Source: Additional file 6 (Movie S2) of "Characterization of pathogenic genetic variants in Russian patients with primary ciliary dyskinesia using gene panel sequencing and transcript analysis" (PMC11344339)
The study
The authors examine 21 Russian families diagnosed with primary ciliary dyskinesia (PCD), an inherited disorder of motile cilia, combining gene-panel sequencing, transcript analysis, immunofluorescence and high-speed video microscopy of airway cells.

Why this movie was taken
One movie is supplied per family to document ciliary beating. This one shows respiratory epithelial cells, nasal according to the text, brushed from a 24-year-old man (PCD-#02 II1) who carries two different truncating DNAH5 variants (c.10815del and c.11653C>T). DNAH5 encodes a heavy chain of the outer dynein arm, a motor of the cilium. Cells were suspended in saline under a coverslip and viewed unstained by phase contrast, 40X objective; no fluorescent marker, so colours report nothing specific. Single panel, no labels, clock or scale bar. The camera ran at 124 frames per second and files are described as slow-motion; the real interval between file frames is not stated. Recordings were made in top and lateral views; which this is is not stated.

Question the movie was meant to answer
Do the cilia of this patient's cells move, and if so, with what pattern, amplitude and coordination?

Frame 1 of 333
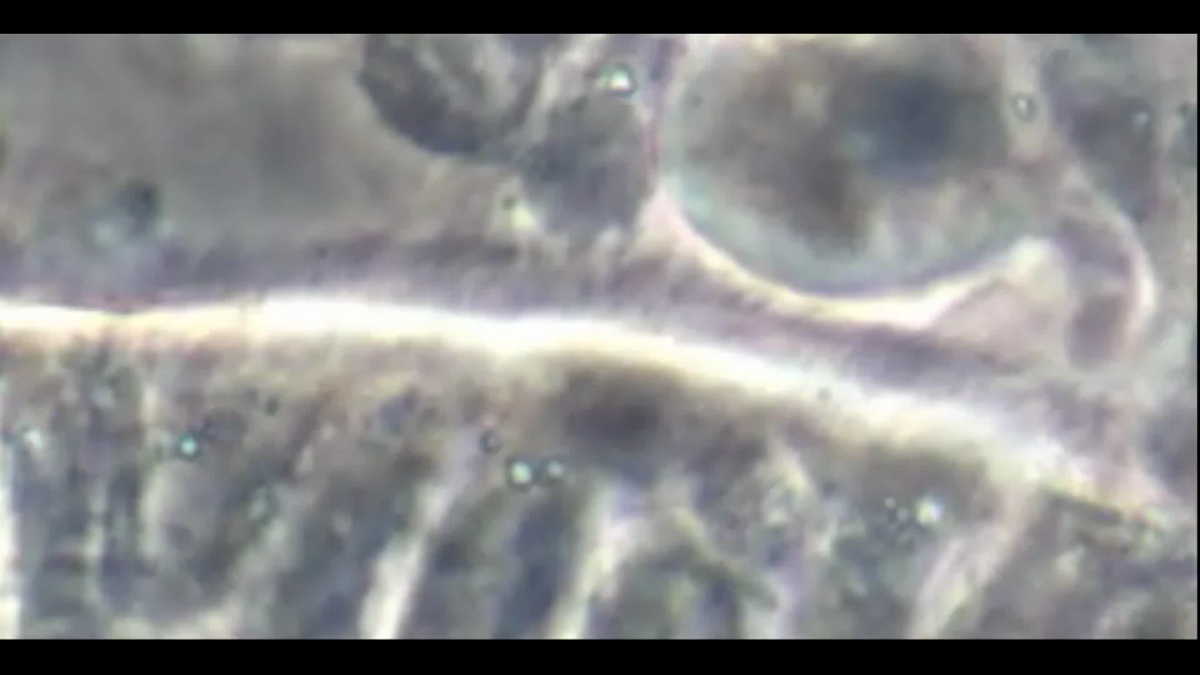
This strip of nasal epithelium is seen from the side: tall columnar cells stand next to one another, and their shared apical surface forms a continuous edge, exaggerated by the phase-contrast halo. From that edge the ciliated cells extend a fringe of fine, roughly parallel striations, their cilia, into the saline. A large rounded body, probably a detached, swollen cell, lies close against the fringe, with other loose cells nearby.

In healthy airway, each ciliated cell carries a couple of hundred cilia, each with nine doublet microtubules around a central pair. Dynein motors use ATP to slide neighbouring doublets, and the axoneme converts sliding into bending. Outer arms supply most of the power and set beat frequency, while inner arms mainly shape the bend. Neighbouring cilia beat in metachronal waves that move mucus.

This patient's two truncating variants, if on opposite DNAH5 copies, should remove a heavy chain the outer arm needs to assemble. In other DNAH5 patients, cilia are typically immotile or only flicker stiffly. Here the cilia are present and fairly upright, so the cells have built and extended axonemes, as expected for a motor defect. One frame cannot show whether they beat; the coming frames test that.

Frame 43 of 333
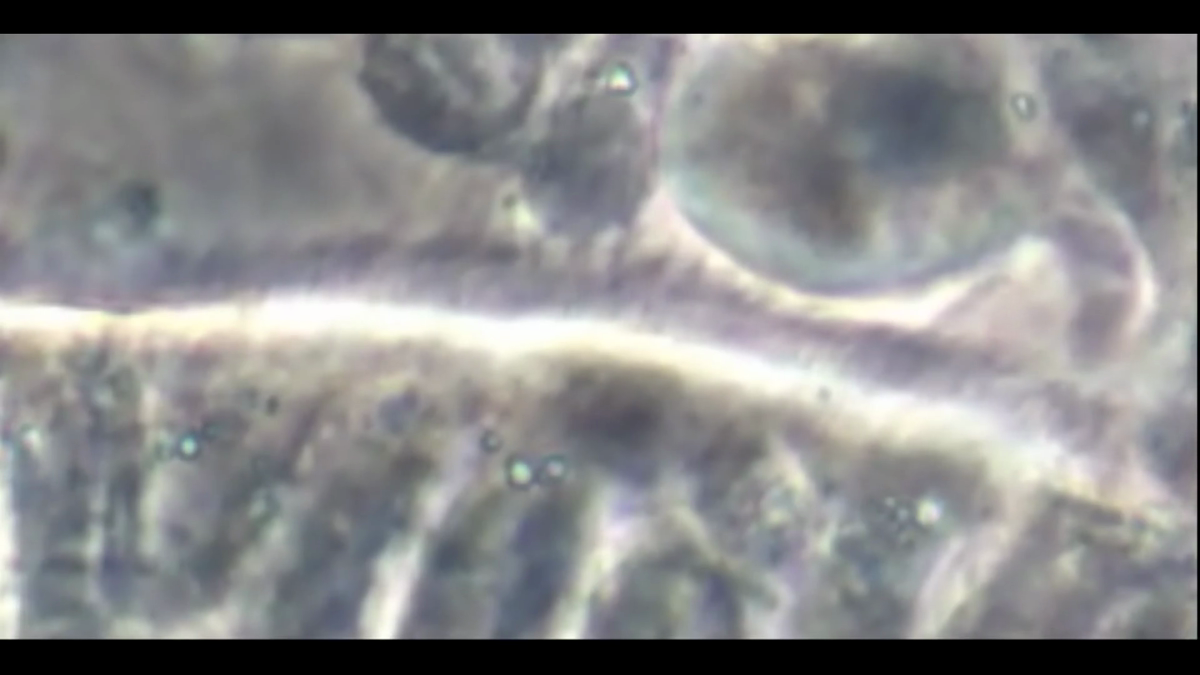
The cilia make no beat across this interval: along most of the fringe the striations keep the same lean and depth, with no effective stroke, recovery stroke or metachronal wave. If the file keeps every camera frame, this spans about a third of a second, in which healthy nasal cilia would typically complete several beats.

The exception is the group of cilia in the gap between the small loose cell and the rounded body. A few of these shafts shift sideways by roughly 5% of their length, each at its own moment, while the loose cell above them and the granules nearby stay steady. This is a small, irregular flicker with no stroke shape and no sign of fluid being driven. The rounded body might restrain the cilia it touches, but the quietest cilia are those away from it, so obstruction alone is a poor explanation for the missing beat.

The missing beat fits absent outer arms: the remaining inner arms probably cannot produce enough sliding to start a normal bend. The flicker could be a weak inner-arm twitch or thermal and fluid jostling of passive shafts. Cell damage or ATP loss from brushing could also abolish the beat, and this movie cannot separate these.

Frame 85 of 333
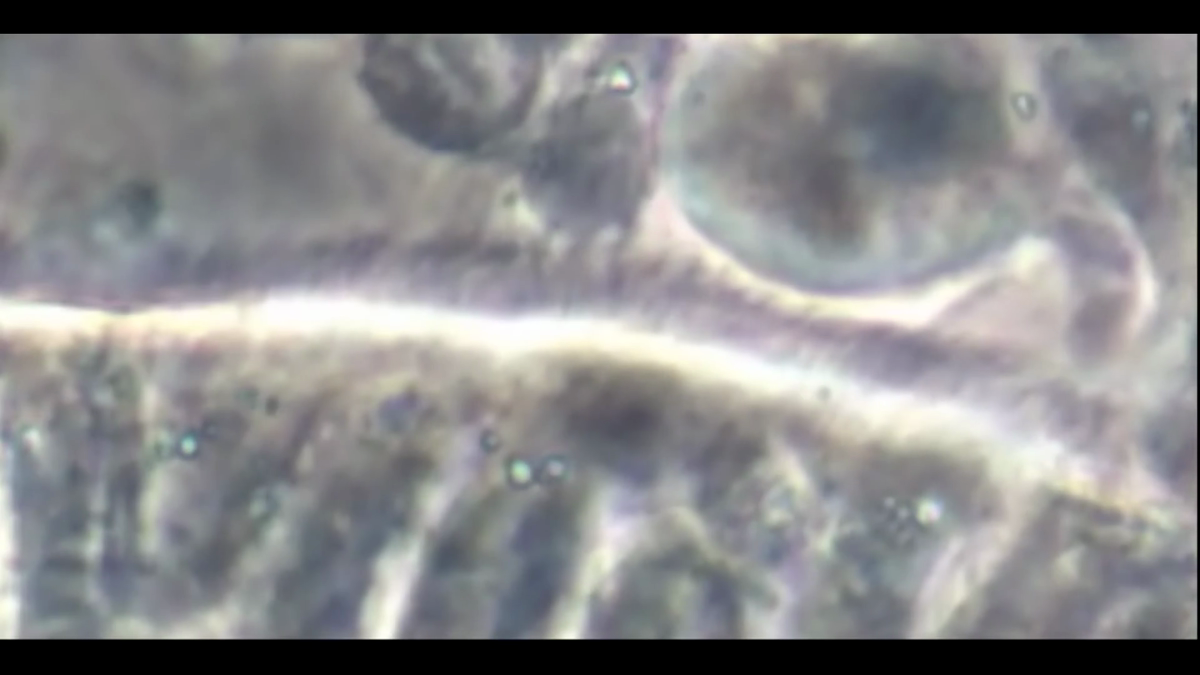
The cilia still do not beat: along the left-out, open part of the fringe and beneath most of the rounded body they keep the same lean and reach, with no stroke cycle and no wave passing from cell to cell. The loose cells and granules also hold their places, so there is still no evidence of fluid transport. If every camera frame was kept, this now spans roughly two-thirds of a second, making a chance match of beat phase an even poorer explanation.

The cilia in the gap beside the rounded body continue to flicker. Early in the interval the shafts nearest that body shift by about 4–5% of their length, and one neighbouring shaft leans slowly over the rest of it. Cell borders and other cilia do not change with them, so a focus change is a poor explanation. Such a small, irregular movement resembles the minimal residual motion recorded in some other DNAH5 patients (PMC11874857), and could come from inner arms, but passive jostling would look much the same. Either way it is far from a propulsive bend.

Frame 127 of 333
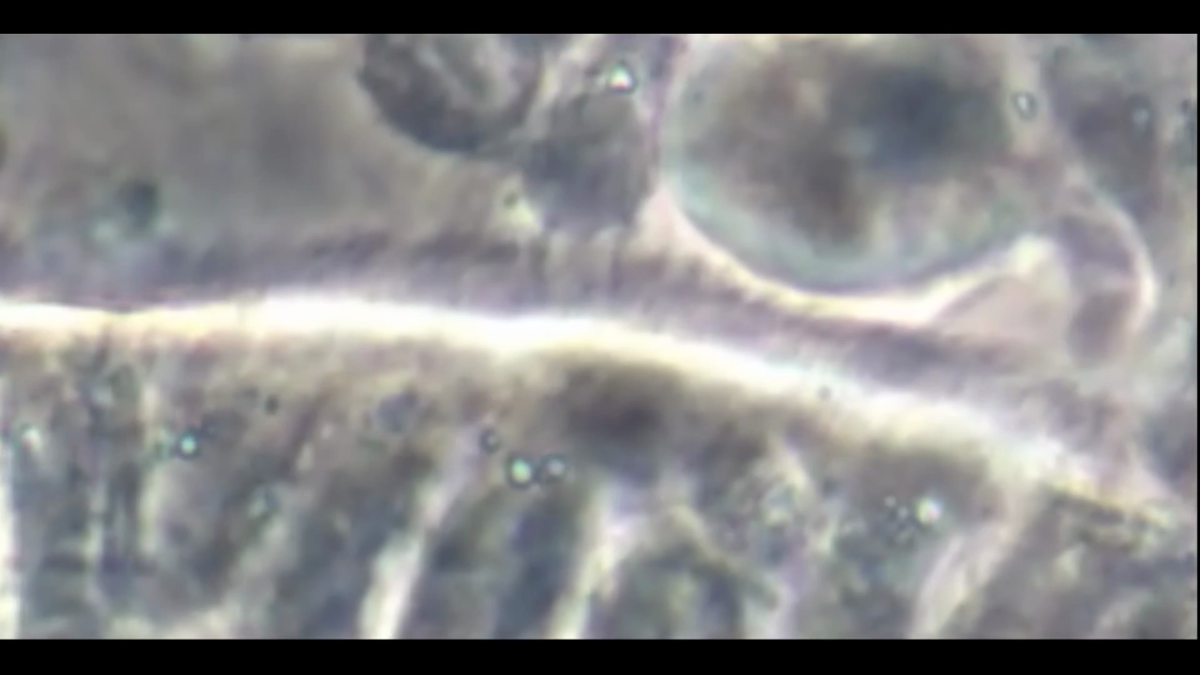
The cilia remain without a beat: most of the fringe keeps its lean and depth, no wave crosses it, and the neighbouring loose cells and granules are not carried along.

The small group of cilia between the loose cell and the rounded body is again the exception, and this time the shafts farther from the rounded body move most. They shift sideways by about 6–7% of their length, blur together for a moment and then stand apart as distinct lines by the end, while the shafts nearest the rounded body barely move. The active spot has therefore changed within the group, which points to cilia moving independently and not to a focus shift or to the loose cell dragging them as a block.

This could be weak, uncoordinated sliding by remaining inner arms, or jostling of passive shafts by the fluid. Neither amounts to a stroke that could move mucus.

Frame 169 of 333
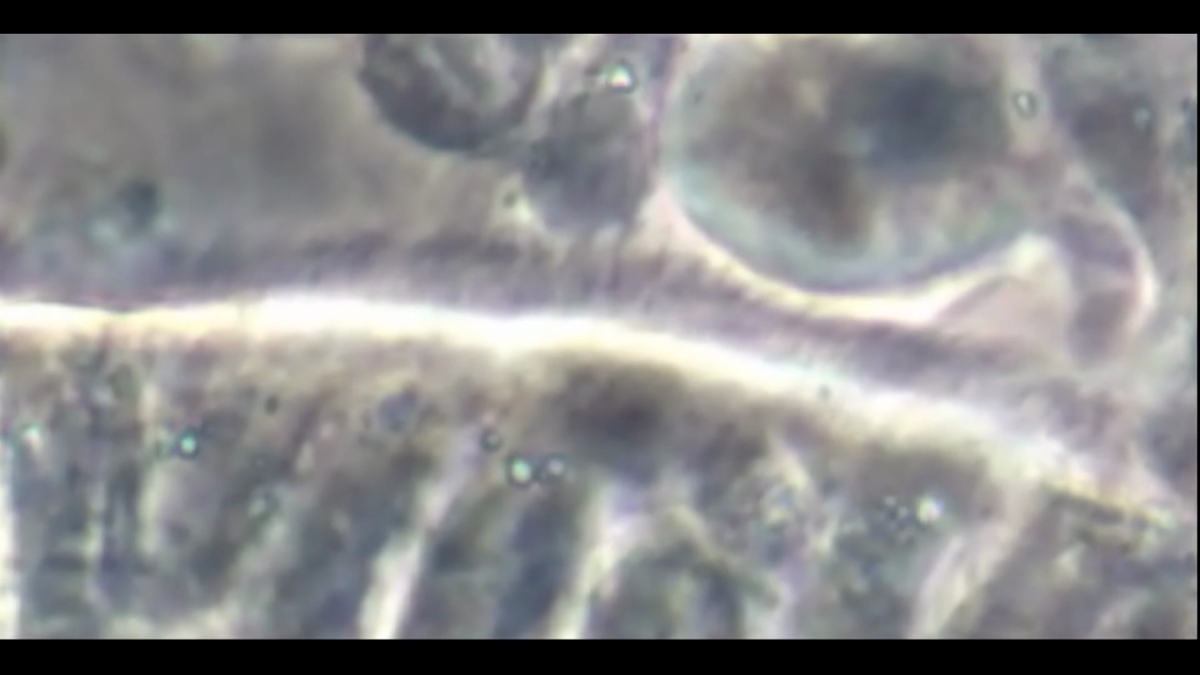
The cilia still generate no stroke. Along the fringe they keep the same lean and reach, no wave crosses the epithelium, and the loose cells and granules are not carried along. If every camera frame was kept, the recording now spans about 1.4 seconds, long enough for a healthy nasal cilium to complete roughly ten or more beats.

The cilia beneath the small loose cell are less restless than before but not still: shafts shift by about 2–5% of their length, at different moments, and return without a regular rhythm. Neighbouring shafts do not move together, so nothing like a coordinated stroke or a metachronal phase lag links them.

Most of these cilia appear to be standing, passive axonemes. That fits outer-arm loss leaving too little doublet sliding to start a bend, but the arms themselves cannot be seen here, and loss of ATP or cell viability remains possible.

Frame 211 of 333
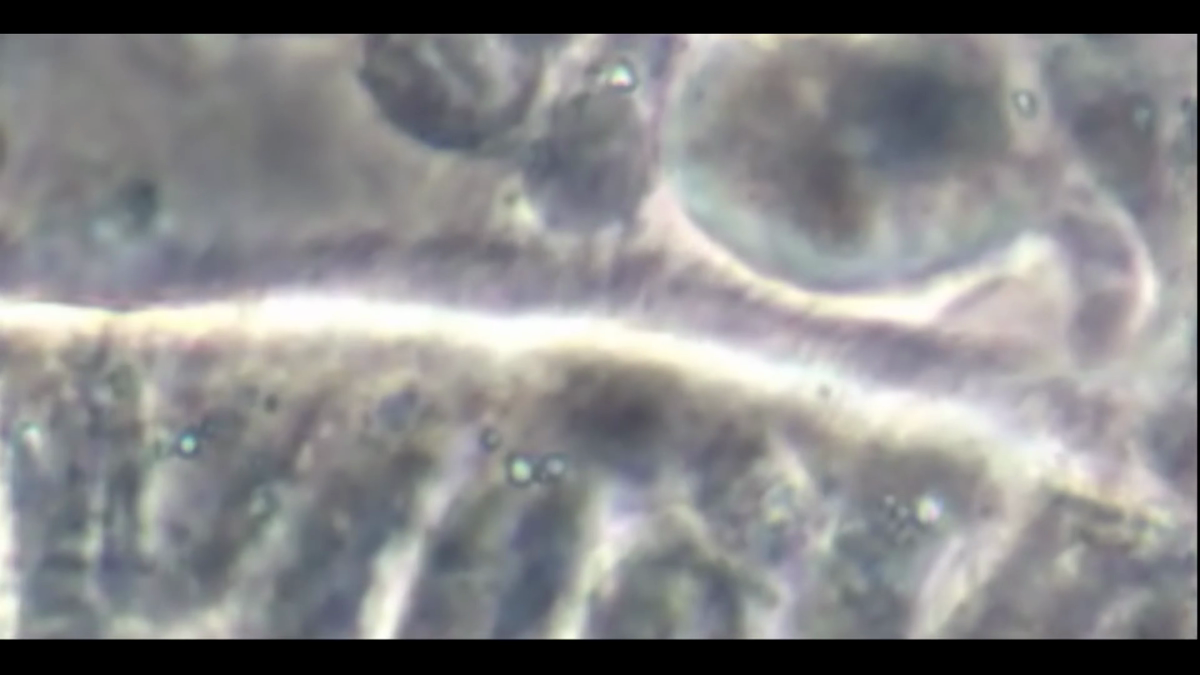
The cilia still produce no stroke: most of the fringe keeps its lean and depth, no wave crosses it, and the neighbouring cells and granules hold their places, so if every camera frame was kept the lack of a beat now spans about 1.7 seconds.

Beneath the small loose cell the flicker is stronger in this interval. In its last third, several shafts nearest the rounded body close up into one dark bundle over a few frames and stay bundled to the end, leaving fine pale streaks beside them near the cell surface. Individual shafts shift by roughly 5–6% of their length, while the loose cell itself stays steady. Closing up and holding is not a beat, which would swing back. It could be weak inner-arm sliding in a few cilia, or shafts that drift together and stick for a while.

Either way, nothing here would move mucus. In the body, such a surface would have to rely mainly on coughing and nose-blowing for clearance, which helps explain the chronic airway infections typical of PCD.

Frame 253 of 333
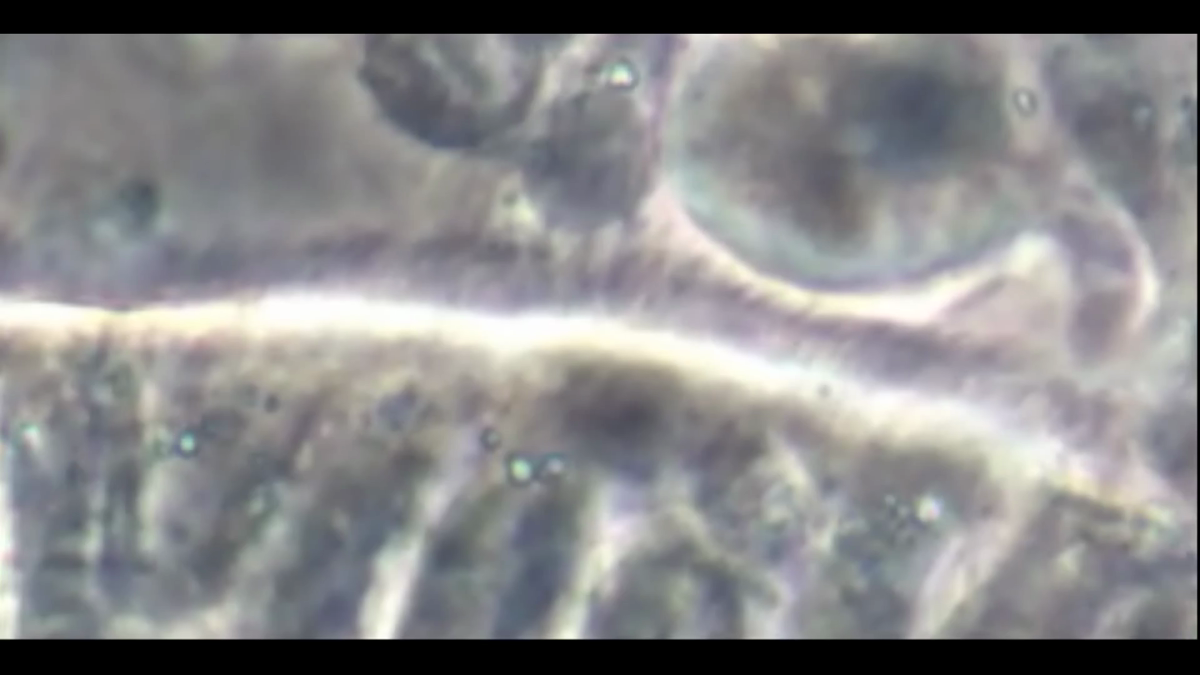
The cilia still make no beat. Most of the fringe keeps its lean and depth, no wave crosses it, and nearby cells and granules are not carried along. If every camera frame was kept, this covers about 2 seconds, in which healthy nasal cilia would complete roughly 20 strokes.

The exception is again the group beneath the loose cell. The shafts nearest the rounded body stay bundled for just over half the interval, then loosen within a few frames into separate lines and remain apart to the end. They shift by up to about a tenth of their length, the largest local movement so far. The abruptness may be exaggerated by compression, because the whole picture refreshes at about the same moment, but the new arrangement lasts and is confined to this spot.

A stroke would swing out and return in a fixed cycle; here a bundle forms, holds and comes apart. Weak inner-arm sliding could do this, and so could passive shafts that cling and release. Neither would be propulsive.

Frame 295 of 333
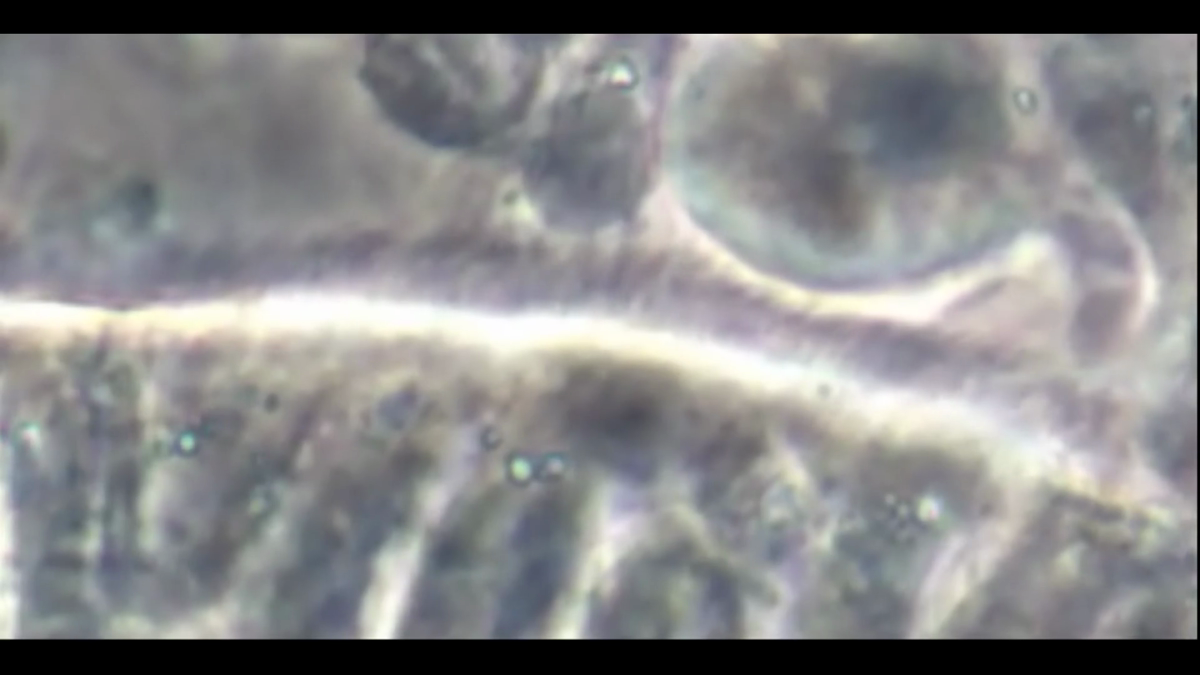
The cilia remain without a beat: along most of the fringe they keep their lean and reach, no wave crosses the epithelium, and nearby cells and granules stay put. If every camera frame was kept, the recording now spans about 2.4 seconds.

The shafts beneath the small loose cell keep rearranging. From about mid-interval those nearest the rounded body part, opening a pale gap between them, and at the very end the gap begins to close. Tracked shafts shift by up to nearly a tenth of their length, while the loose cell above is steady. A single slow parting like this, unmatched by the neighbouring shafts, is not a beat cycle.

The rest of the fringe looks passive from base to tip. In other work, DNAH5 is found in both types of outer arm, paired with DNAH11 in one and DNAH9 in the other, and loss of DNAH9 mainly removes motion near the tip (PMC9234165). Losing DNAH5 would therefore probably disarm the full length, consistent with the missing beat, though poor cell viability could look the same.

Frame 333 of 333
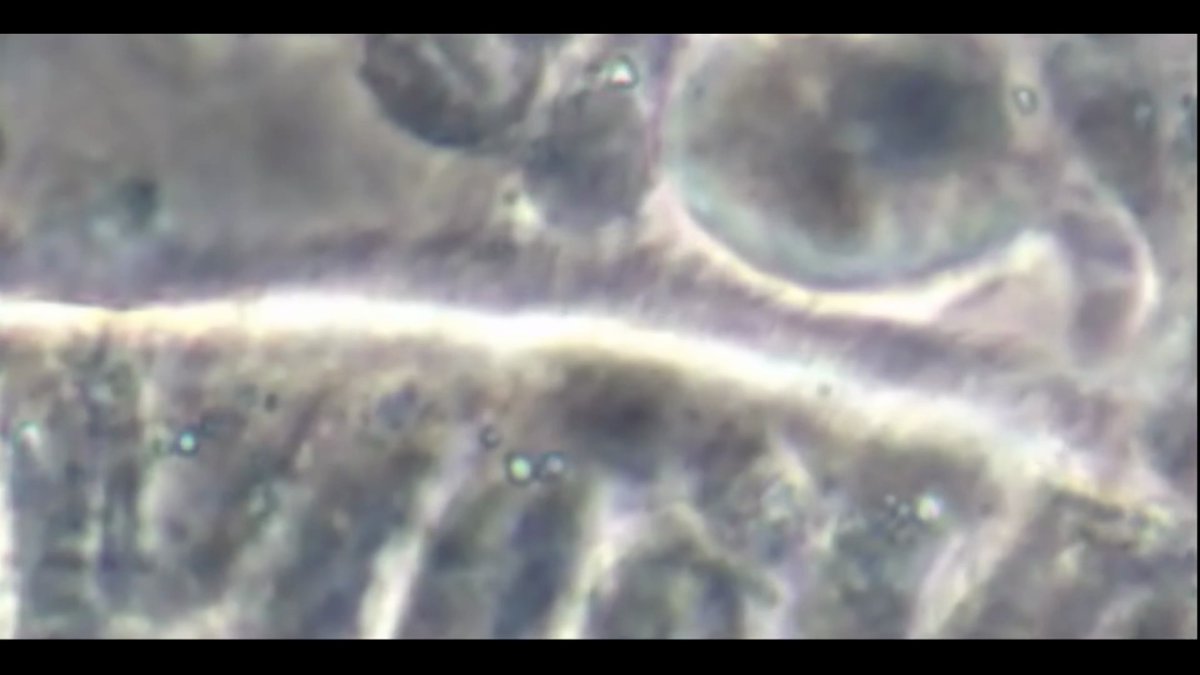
The cilia finish the recording without a beat. Along most of the fringe they keep their lean and reach, no wave passes between cells, and nearby granules and loose cells are not swept along. If every camera frame was kept, this covers about 2.7 seconds, enough for some 25 or more healthy strokes.

The shafts beneath the small loose cell flicker to the end: the gap that had opened near the rounded body closes, they bundle again, and shafts on the far side of the group shift by about 7% of their length. Over the whole recording these shafts share no common rhythm and barely move together. I would call this real local movement, but minimal and uncoordinated, and its cause, weak residual dynein activity or passive jostling, stays open.

For most of this strip, then, there is no stroke amplitude or coordination to describe. That is what DNAH5 loss predicts, but the movie alone does not prove the cause: cilia depleted of ATP can also stiffen, with dyneins locked onto their neighbouring doublets. DNAH5 immunofluorescence could show whether the outer arms are missing, and beating after regrowth in culture would argue for brushing damage instead.

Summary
Nasal ciliated cells clear mucus by bending hundreds of cilia in coordinated waves. Dynein arms use ATP to slide neighbouring doublet microtubules; outer arms provide most of the power, inner arms shape the bend. This patient's two truncating DNAH5 variants, if on opposite copies, should prevent outer arms from assembling.

From frame 1 the columnar cells carry a dense, fairly upright fringe, so they have built and extended cilia. Through frame 333, about 2.7 seconds if every camera frame was kept, most of the fringe holds its lean and depth without a stroke or metachronal wave. One small group, between the small loose cell and the rounded body, flickers throughout: shafts shift by a few percent to about a tenth of their length, bundle around frames 197–236, loosen around 237–243, part around 272–290 and bundle again. They share no rhythm and hardly move together. The preparation drifts slowly as a whole, and the loose cells ease away from the epithelium by a few percent of a cilium's length. That motion is slow and steady, so it looks passive and not driven by cilia. The system is built but not working, as expected without outer arms, although the arms themselves are not visible.

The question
The cilia in this strip do not beat. There is no stroke pattern or coordination to describe, and no sign of fluid transport. A small group does show minimal, irregular flicker, so the strip is not perfectly motionless. In the companion movie of PCD-#014, ciliary tufts swing visibly about once every 36 frames; motion like that would have appeared here about nine times. The still cilia include those well away from the loose cells, so obstruction alone is unlikely.

The movie answers clearly for beating in this strip, but only partly for the patient. It cannot say whether the flicker is powered by dynein. The uncertain frame interval limits timing. One brushed strip cannot separate DNAH5 loss from ATP depletion or cell damage. In a review of DNAH5 patients, about 70% of those with beat data had immotile cilia and 30% had minimal or dyskinetic motion (PMC11874857), so either reading of the flicker would fit.

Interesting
1. Cilia beneath the small loose cell really move (high confidence), while the loose cell above them stays steady, so it is probably not pushing them. Weak inner-arm sliding or thermal and fluid jostling could do this (low confidence in either). The stillness of other exposed cilia slightly favours local activity, unless mucus holds those cilia. Uncompressed recording before and after ATP depletion or a dynein inhibitor would test it: jostling would persist and dynein-driven flicker would stop.

2. The immobile cilia share a similar lean across neighbouring cells. This could reflect common basal-body orientation, or simply crowding and pressure from neighbouring cells (low confidence). In mouse airway, planar cell polarity proteins orient the cilia (PMC9513604), which might not need beating. Basal-foot orientation by electron microscopy, against healthy controls, would test it.

3. A large, smooth rounded body presses against the fringe, which looks shallower beneath it, and keeps its shape. It is probably a swollen, dying cell (moderate confidence) and could signal brushing stress that also drained ATP from the strip. A viability dye, ATP measurement, and re-imaging cilia after regrowth in culture would test this.

